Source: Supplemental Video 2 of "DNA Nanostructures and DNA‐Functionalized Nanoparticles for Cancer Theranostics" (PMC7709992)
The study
This is a review of nanostructures built from DNA and of nanoparticles coated with DNA, used as imaging agents and as drug or gene carriers in cancer. Much of the in vivo work it covers is in tumour-bearing mice, with fluorescence, MRI, CT, Raman or optoacoustic (photoacoustic) imaging.

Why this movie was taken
The caption gives only the video number and the text does not discuss it. The look of the frames suggests optoacoustic imaging of a cross-section through a living animal, probably a mouse; the review describes one such study, using gold nanorods assembled on DNA origami as contrast agent, but the link to this file is unsure. Grey-violet is the channel labelled "Background" (scale mark 2.5E+003). Green is a second channel (scale mark 1.9E+002) with no readable label, possibly the contrast agent. One image panel, with two colour bars at the right. Agent, treatment, body region, time step and scale bar are not given; whether frames follow time or position is not stated.

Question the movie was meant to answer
Where in the section is the green signal found, and does its place, extent or brightness differ between frames?

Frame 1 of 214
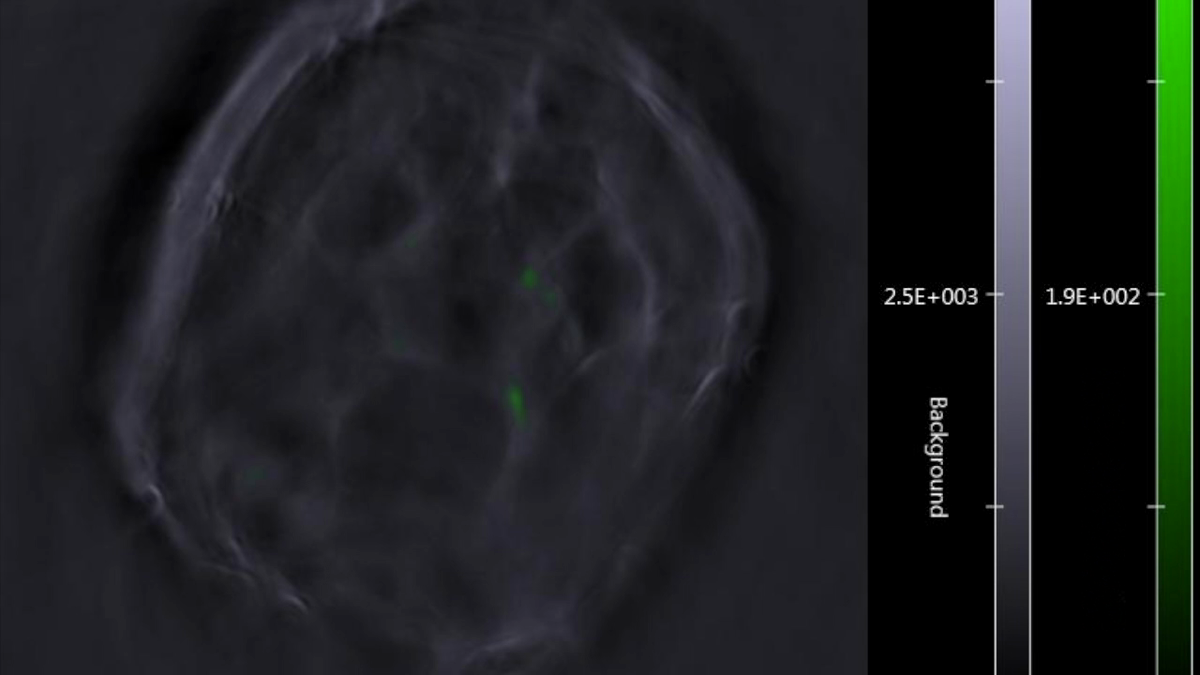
The section appears to cut through the trunk of a living animal, probably a mouse, imaged optoacoustically: tissue absorbs a light pulse, warms and expands slightly, and emits ultrasound. In such images haemoglobin usually dominates, so blood-rich skin, vessels and organs stand out from poorly absorbing tissue. Here the body wall forms the strongest Background rim, while fainter walls inside outline several rounded, dark compartments that could be organs or gut loops; I cannot identify them securely.

The second channel possibly reports a contrast agent. In other work, injected nanoparticles circulate with the blood, are taken up by macrophages in liver and spleen, and can leak into tumours through abnormal vessels, whereas small fragments may leave through kidney and bladder. The movie can test whether this signal stays put, spreads or fades.

At this point the signal is sparse and deep. The strongest focus is narrow and elongated along the margin of a large dark compartment, with a smaller pair nearby and only faint patches elsewhere; the body wall shows almost none. The elongated shape would suit a vessel or a duct, but gut contents or imperfect separation from haemoglobin could also produce it. No tumour is identifiable, and one frame cannot distinguish arrival from retention.

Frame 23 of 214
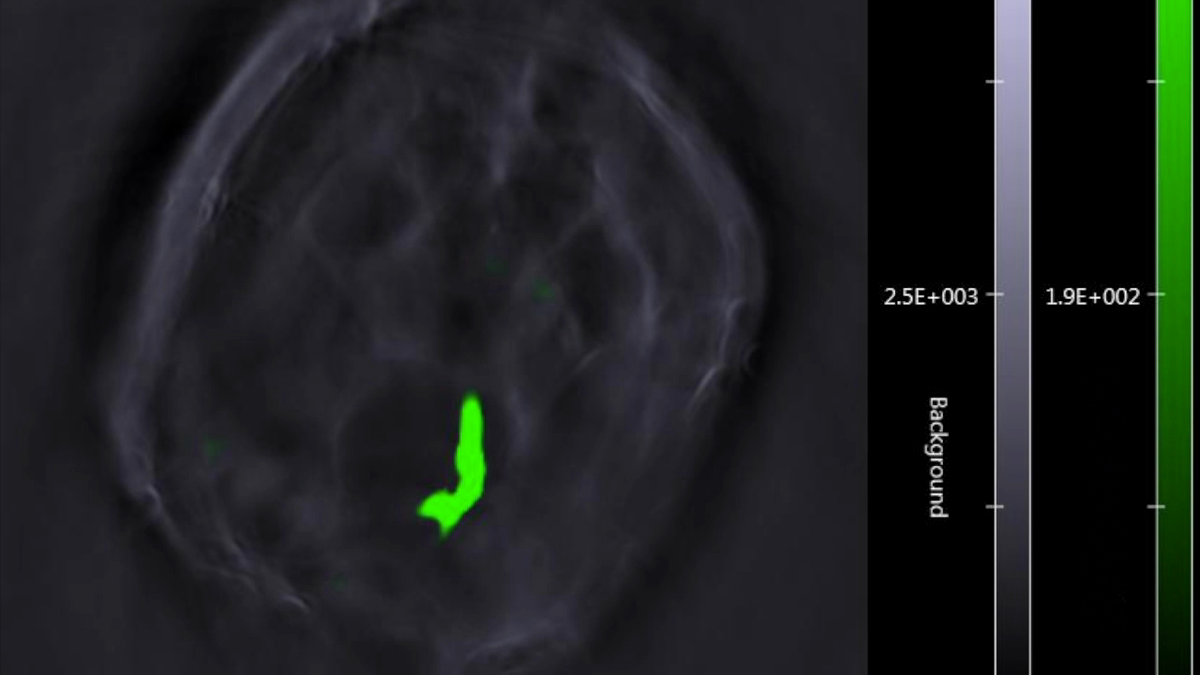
An absorbing agent is probably entering the large dark compartment as a stream. The second channel shows a faint thin streak inside the compartment at frame 19, and in the next distinct image, at frame 23, a thick, bent column reaching the top of the scale. The surrounding anatomy barely changes, so this looks like change over time at one level rather than a new section.

The column lies within the poorly absorbing interior with its foot near the far wall, as expected for agent in a fluid-filled lumen before mixing. A bladder receiving renally cleared agent is the likeliest reading. In the paper's Supplemental Video 3, whose images change at the same frame numbers, two crescents flanking the trunk, placed like the kidneys, light up at frames 12 to 16, just before this column. That order suits filtration followed by urine flow, if both sections come from one animal and run, which is not stated. Neither the inlet nor the flow direction is resolved.

One event comes earlier: a patch in the upper section flares in a single image at frame 9, then vanishes by frame 12. It could be injected agent passing through a pelvic vessel, but weak spots lay there at frame 1, so imperfect haemoglobin separation or noise is as likely. The earlier focus at the compartment margin also faded, which weakens my vessel or duct reading of it.

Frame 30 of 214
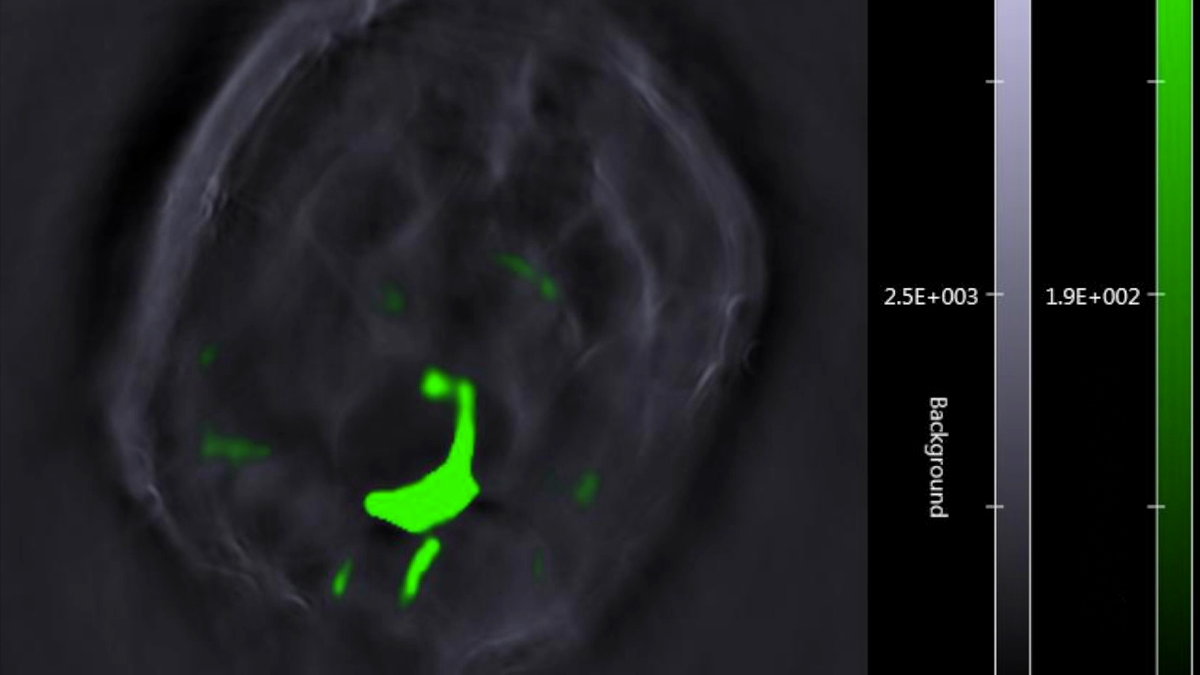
The agent is now collecting in the large compartment: the column persists but its upper part thins, while its foot broadens sideways into a thick pool along the curved far wall. That suits a stream entering fluid and settling before it mixes, probably because the labelled fluid is denser, though the direction of gravity is not given. Most of the lumen remains unlabelled, so mixing is still slow. A bladder receiving concentrated urine fits, as does instilled or gut fluid. A spot at the opposite margin appears and then joins the column, possibly marking the inlet or a curl of recirculating fluid.

Two streaks strengthen beyond the pooled wall. They could be vessels or an outflow path, but ultrasound reconstruction beside so strong an absorber, which also darkens the adjacent Background, could create them.

Some weak flank and upper-section patches brighten in place, making pure noise less likely than I suggested; circulating agent or imperfect haemoglobin separation remains possible.

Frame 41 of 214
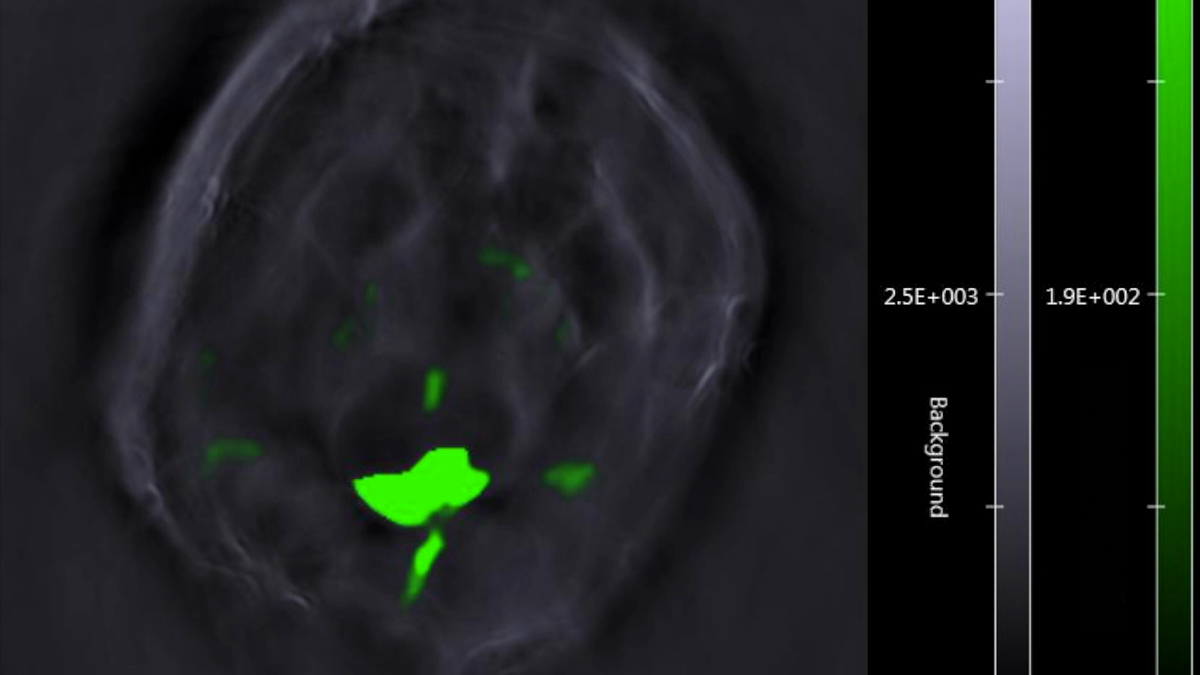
The visible stream into the compartment is dying away, and its tail is draining into the settled pool. The column narrows, then breaks from the spot near the opposite margin by frame 37, and its remaining stump shortens into a broad mound. The pool widens along the curved wall as the column collapses, yet the labelled area stays almost constant from frame 30 to 41, at about a quarter of the compartment. This suits redistribution of agent already inside more than strong fresh inflow in this plane.

The spot moves a little inward by frame 34, then shrinks back toward its starting place as it fades to a short streak. A trailing parcel would have kept travelling toward the pool, so a fixed inlet at or near that margin, seen as its flow weakens, is the better reading. For a bladder this would probably be a ureteral opening, although the ureter itself is not visible and instillation or gut delivery is not excluded. The saturated display hides concentration changes within the pool.

Beyond the wall, the smaller streak disappears and the larger one thins as the pool spreads, giving little support for outflow and favouring reconstruction artefact. One flank patch beside the pool strengthens, but its source remains uncertain.

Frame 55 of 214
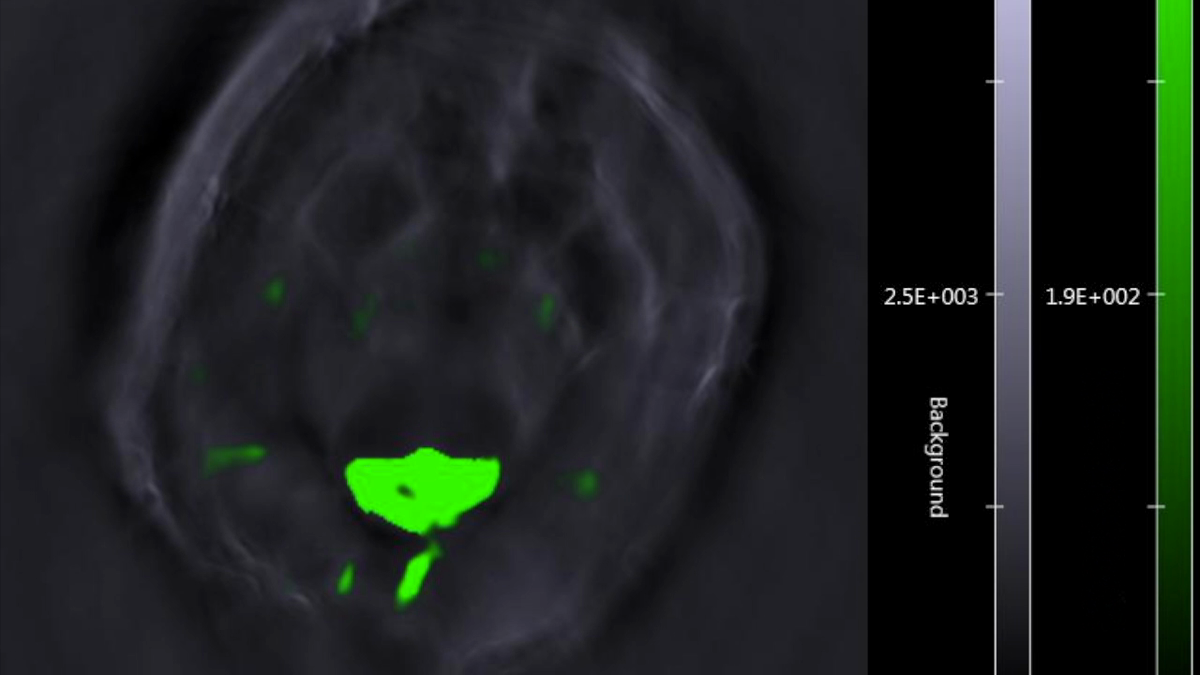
The agent is levelling out as a layer across the compartment. The mound left by the column shrinks to a low central peak, while the pool's shoulders rise on both sides until its upper edge is nearly flat by frame 55. A flat edge is what gravity would give denser labelled fluid lying beneath lighter, unlabelled fluid, and it strengthens the fluid-filled lumen reading, with a bladder still the likeliest candidate.

The last trace near the opposite margin is gone by frame 48, yet the pool keeps widening and deepening. My view that delivery had ended is therefore uncertain: agent may still arrive outside this plane, or the layer may be spreading by mixing.

A small gap opens inside the pool at frame 55. It could be unlabelled fluid, but light depletion or faulty signal separation in so strong an absorber is likelier. Beyond the wall, the small streak returns and brightens, so the earlier thinning no longer argues against outflow; artefact remains possible. The flank patches only fluctuate.

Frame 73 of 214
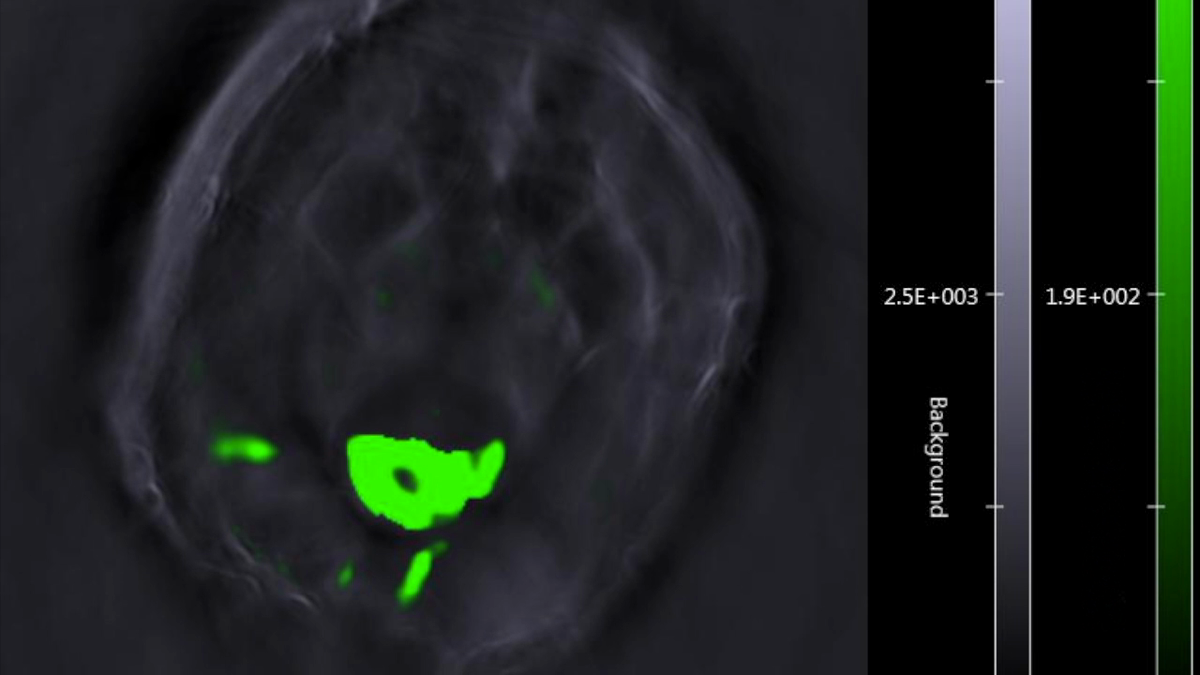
The labelled layer is still creeping up the walls of the compartment, but no longer as a level sheet. The central peak flattens by about frame 67 as one shoulder climbs, and from frame 64 a horn of agent rises along the opposite wall, partly cut off by a notch at frame 73. A resting dense layer should stay flat, so my gravity argument from the flat edge is weakened; slow currents along the wall, fresh inflow from outside the plane or gentle wall movement probably now shape the boundary. The far side of the lumen remains largely unlabelled, so mixing is still incomplete.

The gap inside the pool enlarges until about frame 64, then holds its place. Drifting unlabelled fluid would hardly do that, which favours light depletion or faulty signal separation.

The flank patch dims, then brightens and thickens by frame 73. A vessel or ureter carrying agent is possible, but this signal has fluctuated before. The larger streak beyond the wall persists without lengthening, giving no evidence of outflow.

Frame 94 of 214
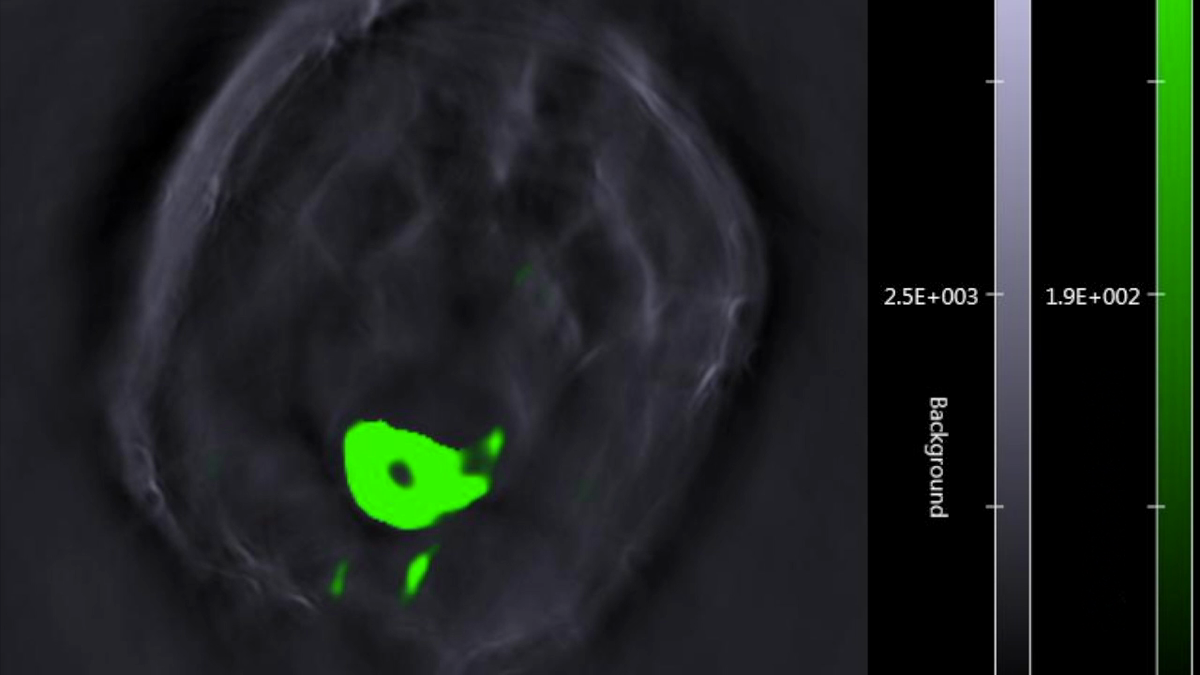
The agent stays inside the compartment, but its upper boundary is now tilted: the labelled layer keeps climbing slowly along one wall while it thins along the opposite one. The notch beside the horn closes by frame 77, then a wider gap opens from frame 87, and by frame 94 only a small tip of the horn remains, joined to the pool by dim signal. A slow circulation could carry labelled fluid up one side and draw unlabelled fluid in at the other, but faulty signal separation could also carve out this gap, as I suspect for the persistent central hole. The tilt further weakens a simple settled-layer picture, and there is no sign of emptying.

The flank patch nearly vanishes by frame 77, and a diffuse one on the other side appears then fades by frame 91. Such brief, stationary signals make my vessel or ureter suggestion less likely. The streaks beyond the wall still fluctuate in place, without evidence of outflow.

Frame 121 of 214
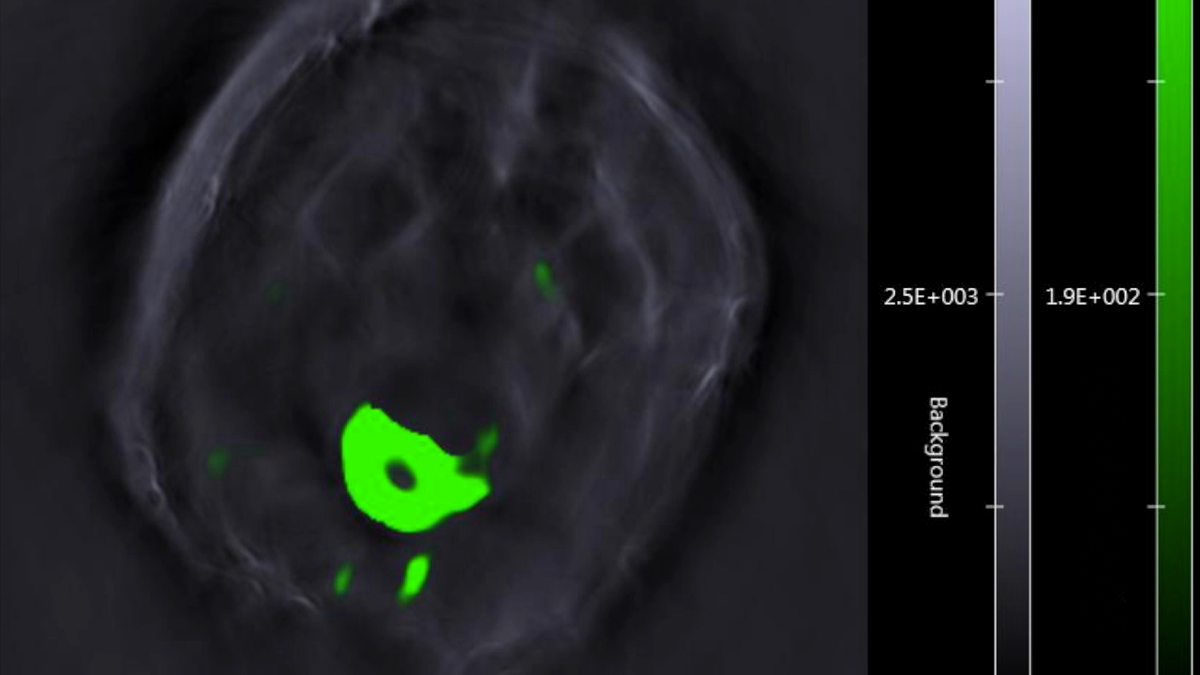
The compartment is still retaining the agent, and redistribution inside it has become slow and one-sided. The labelled layer creeps farther up one wall into a pointed crest, the middle of its upper boundary stays level, and its edge sinks near the opposite wall, where the isolated tip fades unevenly after about frame 98. The labelled area still grows by about 8%. A weak circulation along the wall, carrying labelled fluid up one side while the other is diluted, would probably do this. Continued inflow outside the plane could also feed the climbing side. Neither motion is directly resolved, and the saturated display hides any dilution within the pool.

The tip fades in place rather than sliding into the pool, so dilution or imperfect signal separation explains its loss better than drainage. The central hole enlarges from about frame 109 but stays put, still favouring light depletion.

The pool shows no sign of emptying. The streaks beyond the wall fluctuate without extending. The upper-section patch flares in a single image from frame 119 to 122, where a stronger flare appeared at frame 9 before the compartment held agent, so it is no sign of uptake from the pool.

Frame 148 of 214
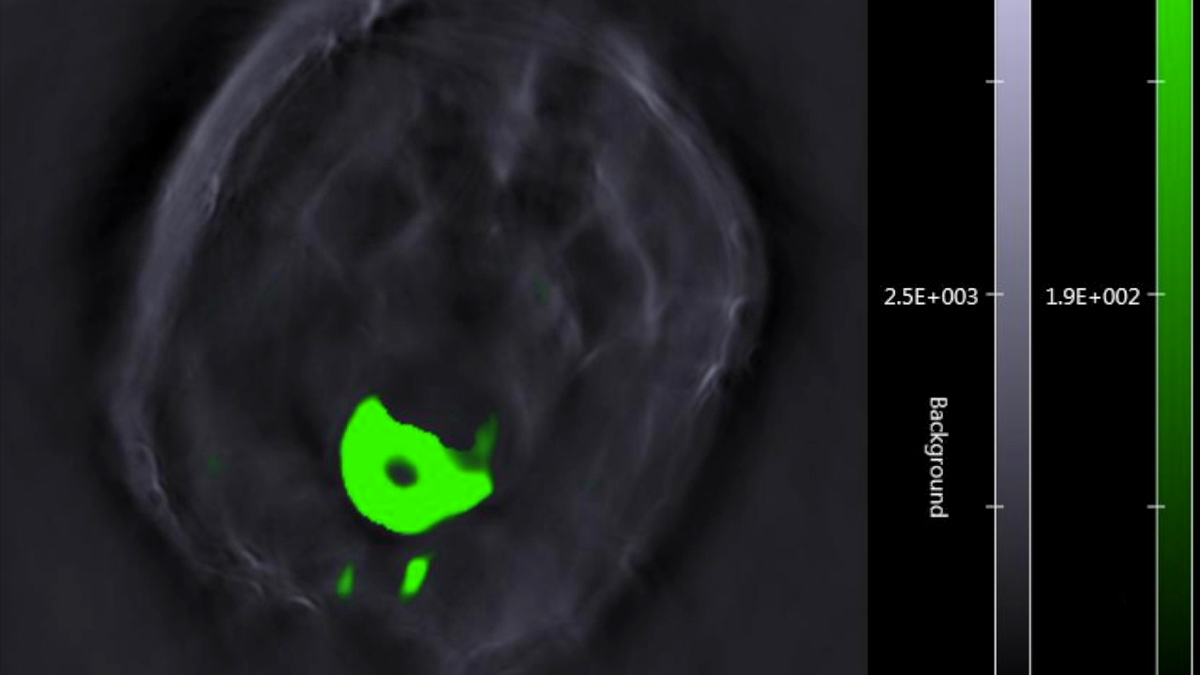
The agent is still spreading slowly in the compartment, with no approach to a steady state yet. The labelled area grows by about another 8%, as much as over the preceding interval, and now covers a little over half of the lumen. The crest climbs slightly farther up one wall, and the lobe toward the opposite wall also lifts a little, while the middle of the boundary hardly moves. Weak circulation along the wall, simple mixing, or slow inflow from outside the plane would all look like this.

Along the opposite wall the tip fluctuates without a lasting loss, while the weak signal linking it to the pool becomes more even. This looks more like local mixing than a parcel being cut off, though imperfect signal separation could still shape the gap. A faint speck appears in the unlabelled fluid just above the boundary around frames 137 to 147 and is gone at frame 148, too weak to identify as a moving parcel.

The central hole varies but ends nearly as large as it began, so its earlier growth has stalled. If light depletion causes it, the pool's absorption may be levelling off, but the saturated display prevents a direct check.

The upper-section and flank patches flicker and fade, giving no sign of tissue accumulation. The streaks beyond the wall neither lengthen nor spread, and the pool does not empty.

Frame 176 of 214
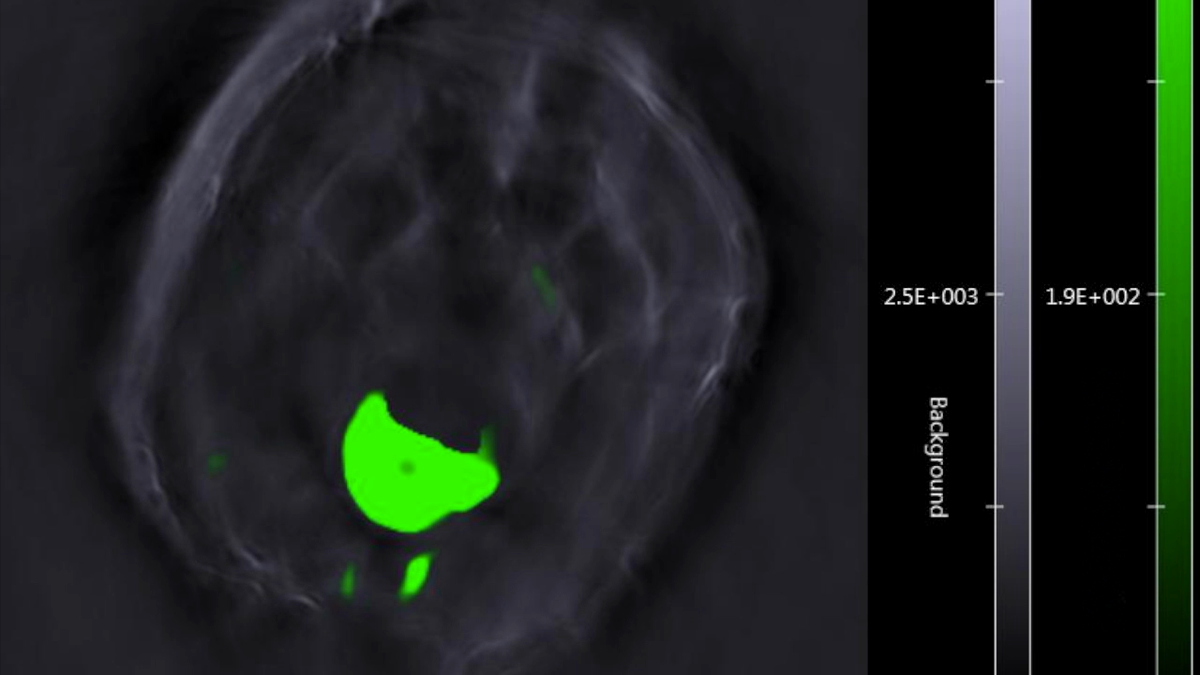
The agent is still mixing within the compartment, and the filling now happens mainly on the opposite side. Labelled fluid extends more fully toward that wall: the weak signal beneath the tip mostly reaches display saturation by frame 176, leaving only a short, thin remnant of the tip above it. A dim hook reaches over the gap from the boundary at frames 151 to 161 before the gap closes. The crest on the other wall hardly moves, and the outer extent of the pool grows by only about 4%, half as much as before. This looks more like local lateral spreading than continued one-sided climbing, although improved signal separation could also close the gap.

The central hole shrinks unevenly and is almost closed by frame 176. If light depletion caused it, dilution of the pool could be letting more light reach its centre; slow mixing into a trapped unlabelled pocket is an alternative I favoured less because the hole stayed put. Saturation hides any dilution in the surrounding pool.

The upper-section patch returns at frame 169, peaks at frame 173 and weakens by frame 176. It lies where the patch flared at frame 9, before the pool formed, and is too variable to establish uptake. The streaks beyond the wall do not extend, and the compartment does not empty.

